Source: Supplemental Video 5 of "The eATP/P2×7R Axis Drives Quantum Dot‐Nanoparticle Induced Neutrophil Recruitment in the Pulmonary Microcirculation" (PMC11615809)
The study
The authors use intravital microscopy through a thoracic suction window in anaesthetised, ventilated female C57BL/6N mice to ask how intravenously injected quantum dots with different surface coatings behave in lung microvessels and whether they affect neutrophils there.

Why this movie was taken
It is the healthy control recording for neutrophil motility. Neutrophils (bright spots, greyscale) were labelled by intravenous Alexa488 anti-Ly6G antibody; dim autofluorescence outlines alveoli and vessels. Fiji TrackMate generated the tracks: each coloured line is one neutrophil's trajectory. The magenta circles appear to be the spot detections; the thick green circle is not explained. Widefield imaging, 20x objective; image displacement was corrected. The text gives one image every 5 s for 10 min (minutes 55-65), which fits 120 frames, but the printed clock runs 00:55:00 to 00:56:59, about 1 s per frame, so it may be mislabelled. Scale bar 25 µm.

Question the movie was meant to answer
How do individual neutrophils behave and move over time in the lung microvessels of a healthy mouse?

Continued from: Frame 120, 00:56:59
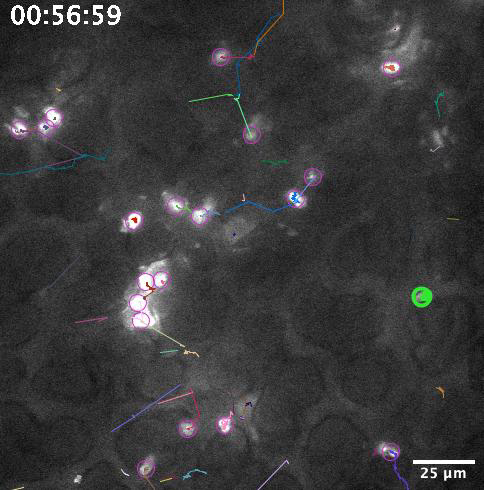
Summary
A healthy lung holds neutrophils in its narrow alveolar capillaries while blood passes others through. Here a core of residents, including cells in the central septa, the upper left and the lower part of the bright patch, stayed within about 2-7 µm of their starting positions from 00:55:00 to 00:56:59. Around them, neutrophils arrived, paused and left one at a time. One entered the left-hand vessel by 00:55:21, advanced in slowing steps, changed shape and vanished at 00:56:00. Another at the upper border waited about twelve frames, then hopped about 10-11 µm by 00:55:38 and again by 00:55:41. Stretching before release and rounding afterwards suggest squeezing through tight segments, with blood pressure as the probable driver. Exchange continued: sites emptied around 00:56:07-00:56:11, two cells followed one route into the central septum by 00:56:47, and three transient sites probably cleared by 00:56:56. Small groups grew a little: the upper-left pair gained a third cell at 00:56:32, and the bright patch gained a compact cell at 00:55:19 and probably another at 00:56:55. No exit into tissue was evident, but vessel walls are unlabelled.

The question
Partly answered. Healthy-lung neutrophils showed three behaviours: prolonged arrest (compare 00:55:00 with 00:56:59), pause-and-hop transit (00:55:25, 00:55:38-00:55:41, 00:55:57) and, in a few cells, slow movement that may be crawling (lower-right cell, 00:55:41-00:56:59). Arrest and hopping are clear. Crawling is not separated from squeezing or flow, because the vessel walls and plasma are unlabelled. Other work reports that marginated neutrophils in healthy lung crawl only a few micrometres [PMC7683517]. Speeds are uncertain about fivefold because clock and text disagree. Some tracks may join different cells, and focus changes mimic arrivals or losses. One field gives a baseline description, but cannot by itself show how quantum dots alter it.

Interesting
1. Of about fifteen single-frame hops measured, roughly half were 10-12 µm and the rest 13-26 µm. Neutrophils may lodge at preferred points in the capillary mesh; segments are described as about 3-10 µm long [PMC5234697], so a hop may cross one or several. Moderately sure that hops are discrete, less of a fixed step, since a frame can hide several steps and some links assume identity. Test: faster imaging with labelled plasma or endothelium, comparing stops with branch points and diameters.

2. Different neutrophils apparently reused routes and holding sites: the stops of the upper-border vessel (first at 00:55:25, again at 00:56:25), the lower central septum, the curved lower-border segment, and a spot beside the bright patch that lit for one frame at 00:55:18, 00:55:53 and 00:56:53. After the first and last of these, a new body appeared in the patch within two frames. Local narrowing or adhesiveness could set these traps. Moderately sure. Test: map dwell times over longer recordings with vessel labelling, and block integrins; geometric traps should persist.

3. Two cells moved slowly but directionally. The lower-right cell travelled about 15 µm net between 00:55:41 and 00:56:59, and the faint upper-central cell about 8 µm between 00:55:00 and 00:56:00, while nearby tissue shifted about 1 µm or less. My frame-by-frame caution may have understated crawling; over these intervals it is plausible, though slow squeezing remains possible. Low to moderate confidence. Test: verified timing, plasma flow direction, and integrin or actin inhibition.

